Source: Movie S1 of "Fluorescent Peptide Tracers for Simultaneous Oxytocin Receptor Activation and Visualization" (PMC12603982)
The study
The authors make fluorescent peptides derived from the hormone oxytocin, as tools to study the oxytocin receptor, a G protein-coupled receptor, and test them in cultured cells.

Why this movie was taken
To test whether one tracer, compound 11, can be used for real-time imaging in living cells. The cells are HEK293 stably overexpressing the human oxytocin receptor with GFP fused to its C-terminus. Green is the GFP-tagged receptor. Red is the tracer, which carries the dye Cy3; overlap of green and red looks yellow. The tracer was given during acquisition, at 10 nM if this is Movie S1 (about 17 min) or 100 nM if Movie S2 (about 14 min). Imaged on a ZEISS Lattice SIM microscope. Single panel, 50 frames, no clock printed; the frame interval and the exact moment of tracer addition are not given. Scale bar 10 µm.

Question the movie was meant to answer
Where are the receptor and the tracer over time during exposure to the tracer, and does the shape of the cells change?

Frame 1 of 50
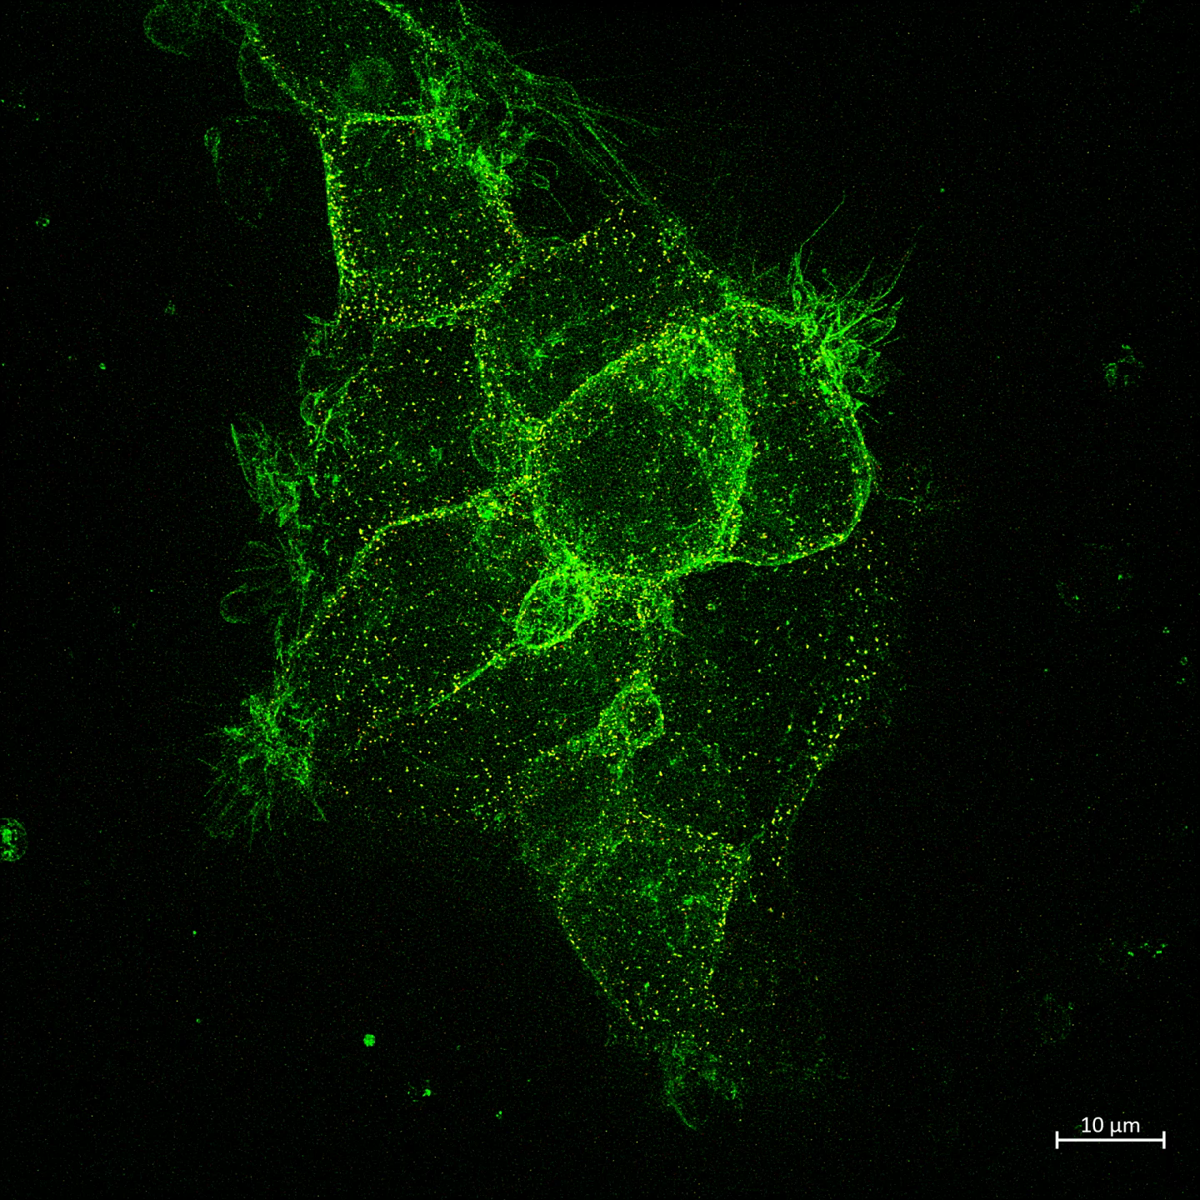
These HEK293 cells, packed into an island, carry the oxytocin receptor with GFP on its cytoplasmic tail, so GFP reports receptor location whether or not ligand is bound. The receptor spans the plasma membrane and binds oxytocin from outside. In other work, agonists make it signal mainly through Gq/11 and calcium, then GRK phosphorylation and β-arrestin draw it into clathrin-coated pits and endosomes within minutes. The Cy3 tracer, built from oxytocin, tests whether ligand and receptor can be followed together in living cells, and whether the cells change shape.

Much of the receptor is still at the surface: GFP outlines cell borders and contacts and fills the tufts of fine, filopodia-like protrusions at the free edges. The tracer has nevertheless already reached the cells, because many small puncta carry both Cy3 and GFP, along borders and across the cell faces. The protrusions are rich in GFP but show little Cy3, which argues against simple bleed-through. So this is not a clean pre-ligand baseline; binding probably began before this frame. The puncta may be receptor clusters, coated pits or early endosomes; one optical section cannot separate those over the cell faces from those just inside. The cells are spread and joined, with a few rounded protrusions resembling blebs.

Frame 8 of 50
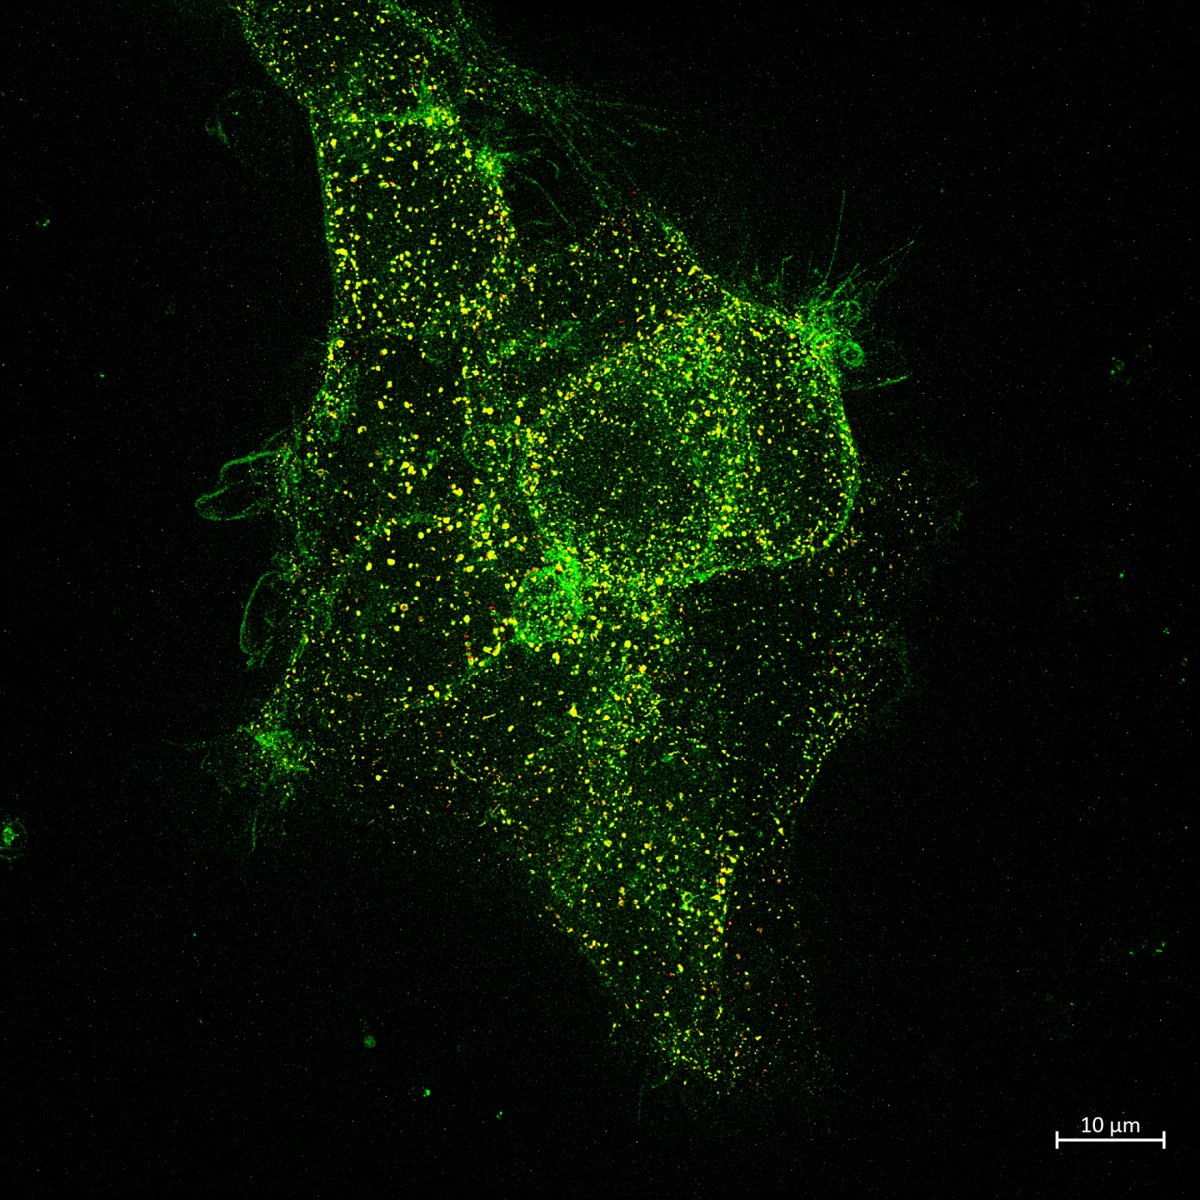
The cells are taking receptor and tracer in together. Cy3 climbs from the first frames, and the puncta carrying both GFP and Cy3 grow steadily larger and brighter across the cell faces, while GFP along the cell contacts thins and breaks up. Bleaching alone would not brighten GFP in puncta as borders dim, though a small focus shift may contribute. This favours endosomes over surface clusters for the larger bodies, a few of which look ring-like. They probably enlarge as incoming vesicles fuse, as early endosomes do in other work.

Nearly all puncta keep both labels, so ligand and receptor still travel together. The few Cy3-only spots may be vesicles that moved between channel exposures rather than ligand that has separated. Cells differ: puncta stay smaller in the rounded central cell and, most clearly, in the flat cell below it.

The island also starts to contract. Its right-hand edge draws in by about 1 to 1.5 µm, while fragments on the coverslip stay put, so this is not stage drift. The dense tufts become sparser and turn into looped, bleb-like outlines on one side. Activated Gq/11 could drive this by engaging actomyosin: in other work Gq-coupled receptors activate RhoA through p63RhoGEF (PMC5105084). The movie reports neither Rho nor myosin. The cells stay joined.

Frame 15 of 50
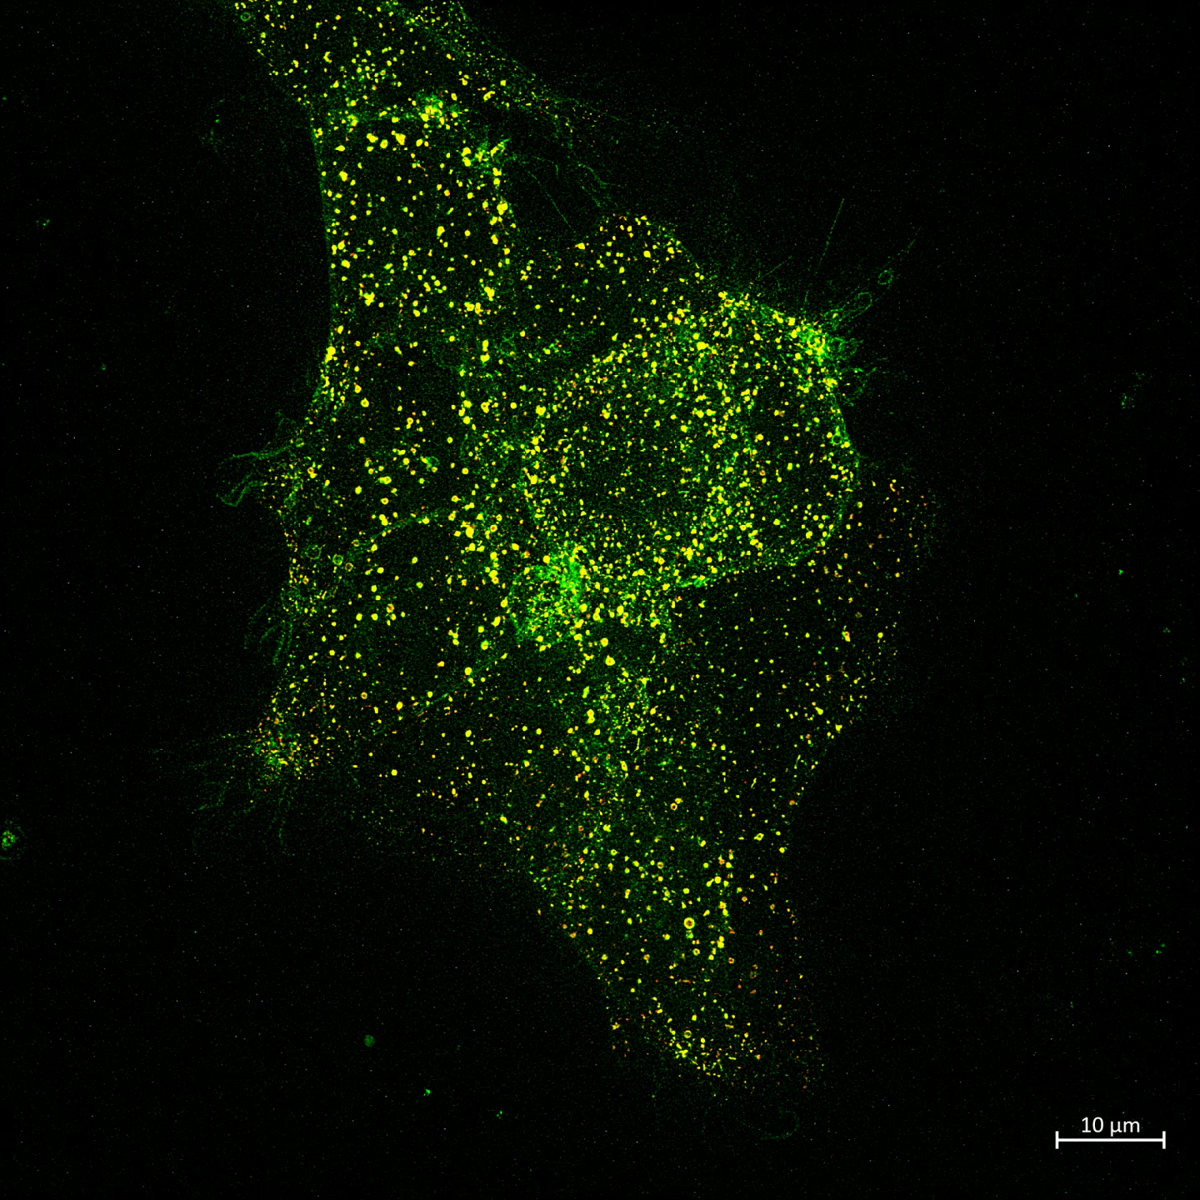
Internalization continues but slows in the cells that started first, and the slower cells catch up. Tracer signal levels off in the left-hand cells but still rises in the rounded central cell, where fine puncta give way to larger bodies carrying both GFP and Cy3. Those in the flat cell below it also enlarge, so the earlier difference was at least partly one of timing. GFP fades further from the contact between the two uppermost cells and from the central cell's edge. Receptor-bearing fragments lying free on the coverslip have also lost over half their GFP by now, so bleaching explains a good part of that fading. The growing share of GFP inside tracer-labelled bodies, about 40%, is the better evidence for transfer to endosomes.

More bodies now resolve as rings, especially in the lower cells, with both labels on the rim. Receptor and tracer therefore appear to share the endosome's limiting membrane, as expected if ligand is still bound, although SIM reconstruction can exaggerate rings.

The knot of membrane below the central cell stays GFP-rich. At the lower-left tip, the tuft gives way to a cluster of dual-labelled puncta at its base. The large side loops shrink, and the first faint GFP-rich rings over 1 µm across form just inside that margin. The right-hand edge creeps further inward, so contraction continues slowly.

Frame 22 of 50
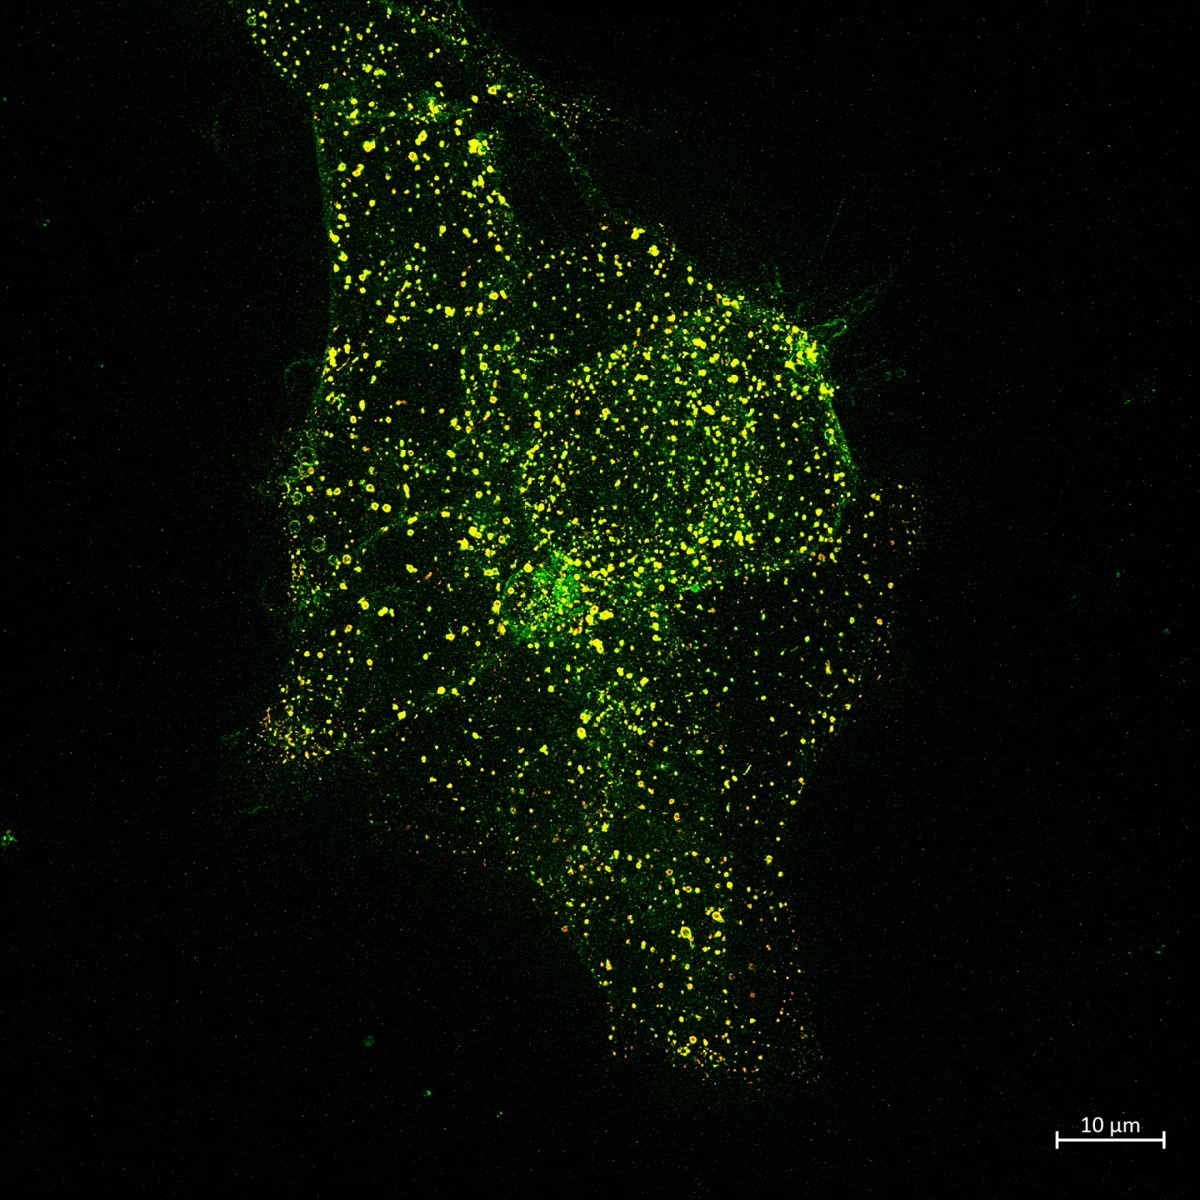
The cells now seem to be consolidating receptor and tracer they have already taken in, more than starting many new puncta. The tracer-labelled bodies become fewer and slightly larger, and more rings appear in the two left-hand cells and the lowest cell. Homotypic fusion of early endosomes would explain this, although no single merger can be followed at this frame rate and bleaching or a small focus shift could hide the finest spots.

GFP fades further at the edges and contacts, while nearly all large bodies keep both labels. Bulk separation of ligand from receptor is therefore not evident, nor is a move into one perinuclear cluster.

Contraction becomes plain at the lower-left tip, which moves about 1.5 µm inward in this interval. The right-hand corner has now withdrawn nearly 3 µm from its starting position. The long filaments there keep their outer ends fixed to the substrate while the cell edge backs away from them, as retraction fibres do, so the edge is truly retreating rather than merely dimming. The left-hand free edge loses most of its fine protrusions and loops. In their place, GFP-rich rings about 1 to 1.5 µm across lie just inside the margin. They may be macropinosomes formed as the loops folded back.

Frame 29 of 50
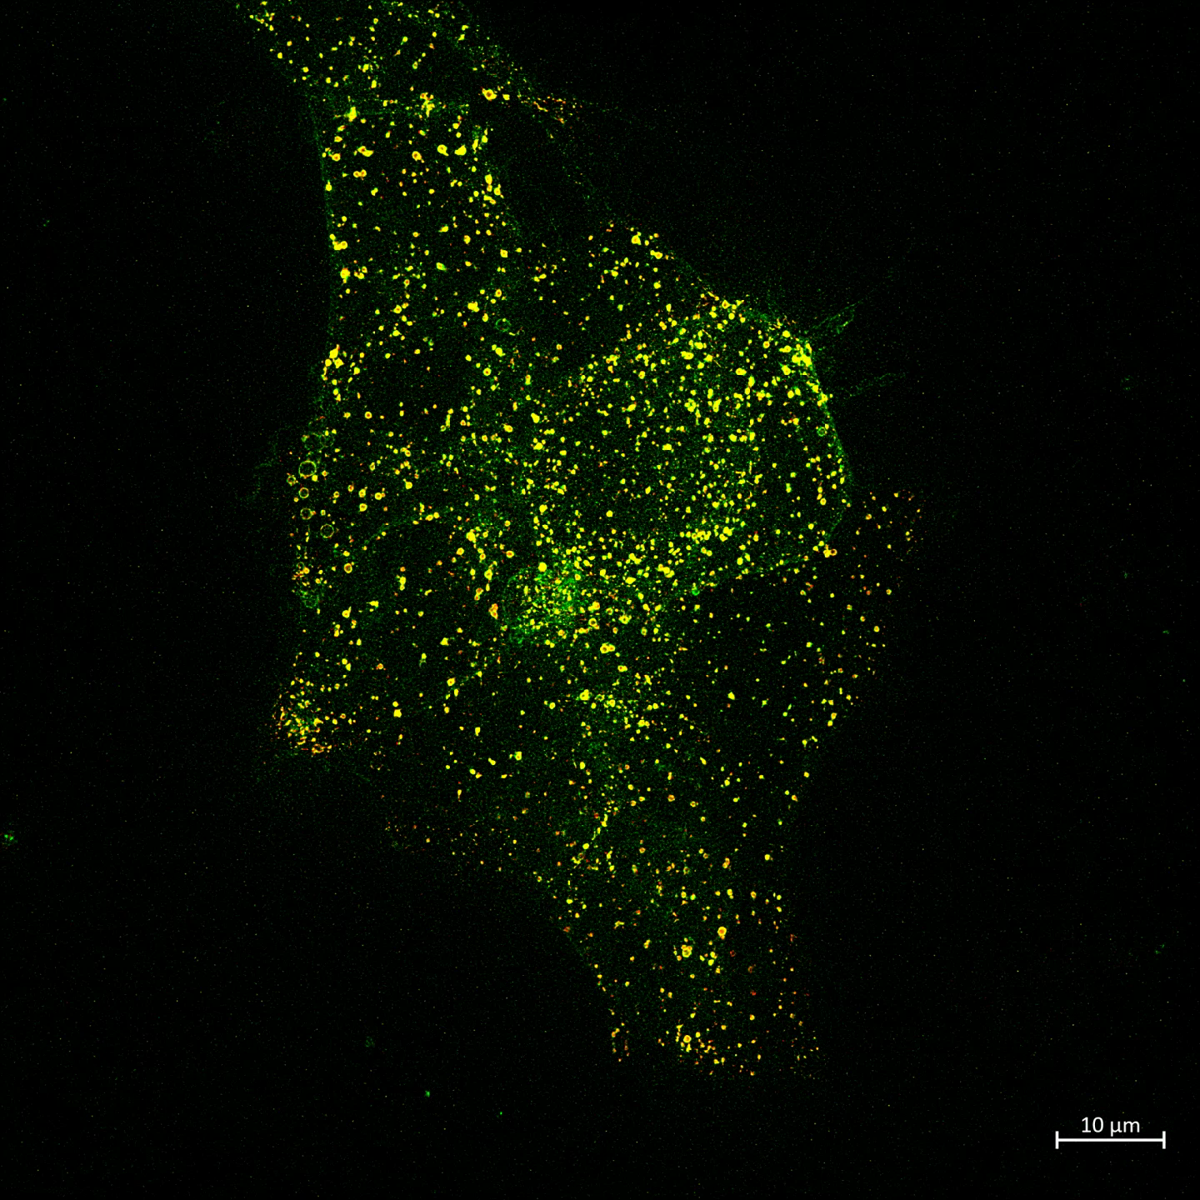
The cells keep consolidating what they have internalized, at a slower pace than early on. The dual-labelled bodies become fewer and reach their largest typical size, and the share of GFP inside them has nearly stopped rising, at about 44%. The knot of membrane beneath the central cell, so far the main GFP-rich holdout, dims, probably as its receptor also internalizes, though bleaching could contribute.

Ligand and receptor still share nearly all endosomes, but more bodies now look Cy3-rich, mainly in the lowest cell and at the lower-left tip. Since this GFP faces the cytosol, acidification inside the endosome should not quench it directly. Faster GFP bleaching or some receptor sorting away from ligand are both possible. Total Cy3 is also past its peak, so the tracer is fading too.

Along the left margin, the GFP-rich rings persist as individuals, and the largest widens to about 1.6 µm. Small dual-labelled bodies sit against their rims, and the rims now carry some Cy3, consistent with macropinosomes receiving membrane from tracer-bearing endosomes. The contraction goes on: the lower-left tip moves in about another 1 µm, and the right-hand corner has withdrawn about 3.3 µm in all. Fine protrusions keep disappearing, yet the cells remain joined.

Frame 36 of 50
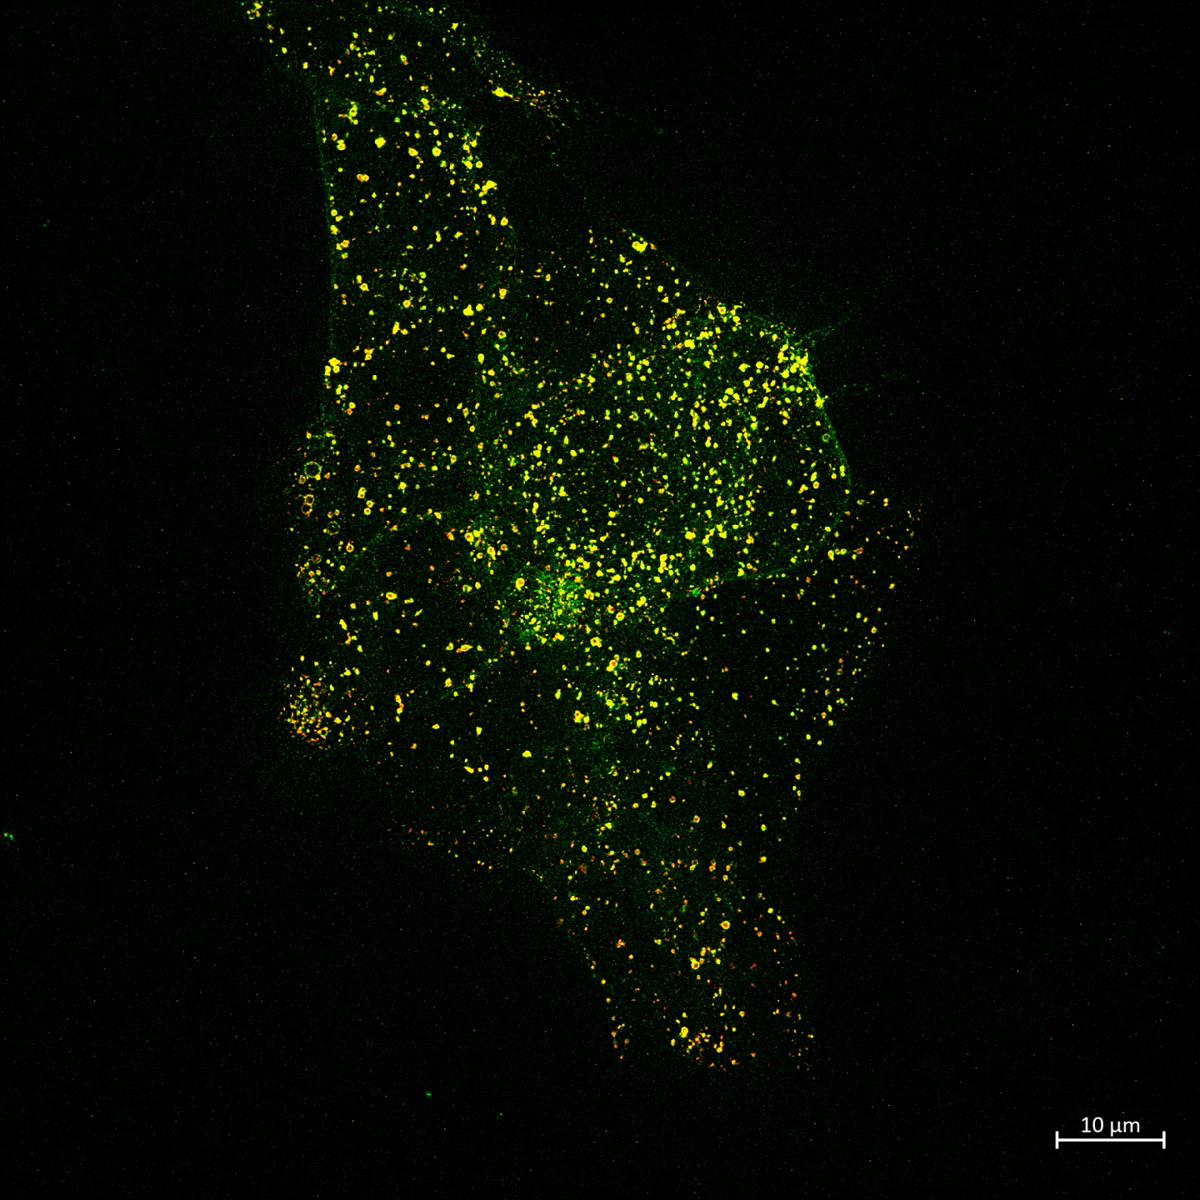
Receptor and tracer trafficking is on a plateau. Endosomes carrying both labels still fill the cells and keep shifting position, but they are slightly sparser, they no longer enlarge, and the share of GFP they hold stays flat. Slow fusion, movement out of the optical section and bleaching could each explain the thinning. Total Cy3 has fallen about a fifth from its peak, so neither label is still accumulating visibly. The endosomes have not gathered beside the nucleus, so bulk delivery to a recycling or late compartment is not evident.

Some receptor remains outside these bodies: GFP still faintly traces the central cell's outer edge and lower contact, and the knot beneath it persists as a GFP haze with fine dual-labelled puncta. This may be receptor not yet internalized or receptor returned by recycling.

Along the left margin, the large rings become fewer, though the largest still spans about 1.6 µm. Smaller rings and puncta with clear Cy3 become more prominent, so the vacuoles may be shrinking or fusing with tracer-bearing endosomes. The island keeps contracting while trafficking levels off: the lower-left tip and the right-hand corner have each moved about 4 µm inward from their starting positions. The remaining right-hand filaments fade in place behind the retreating edge.

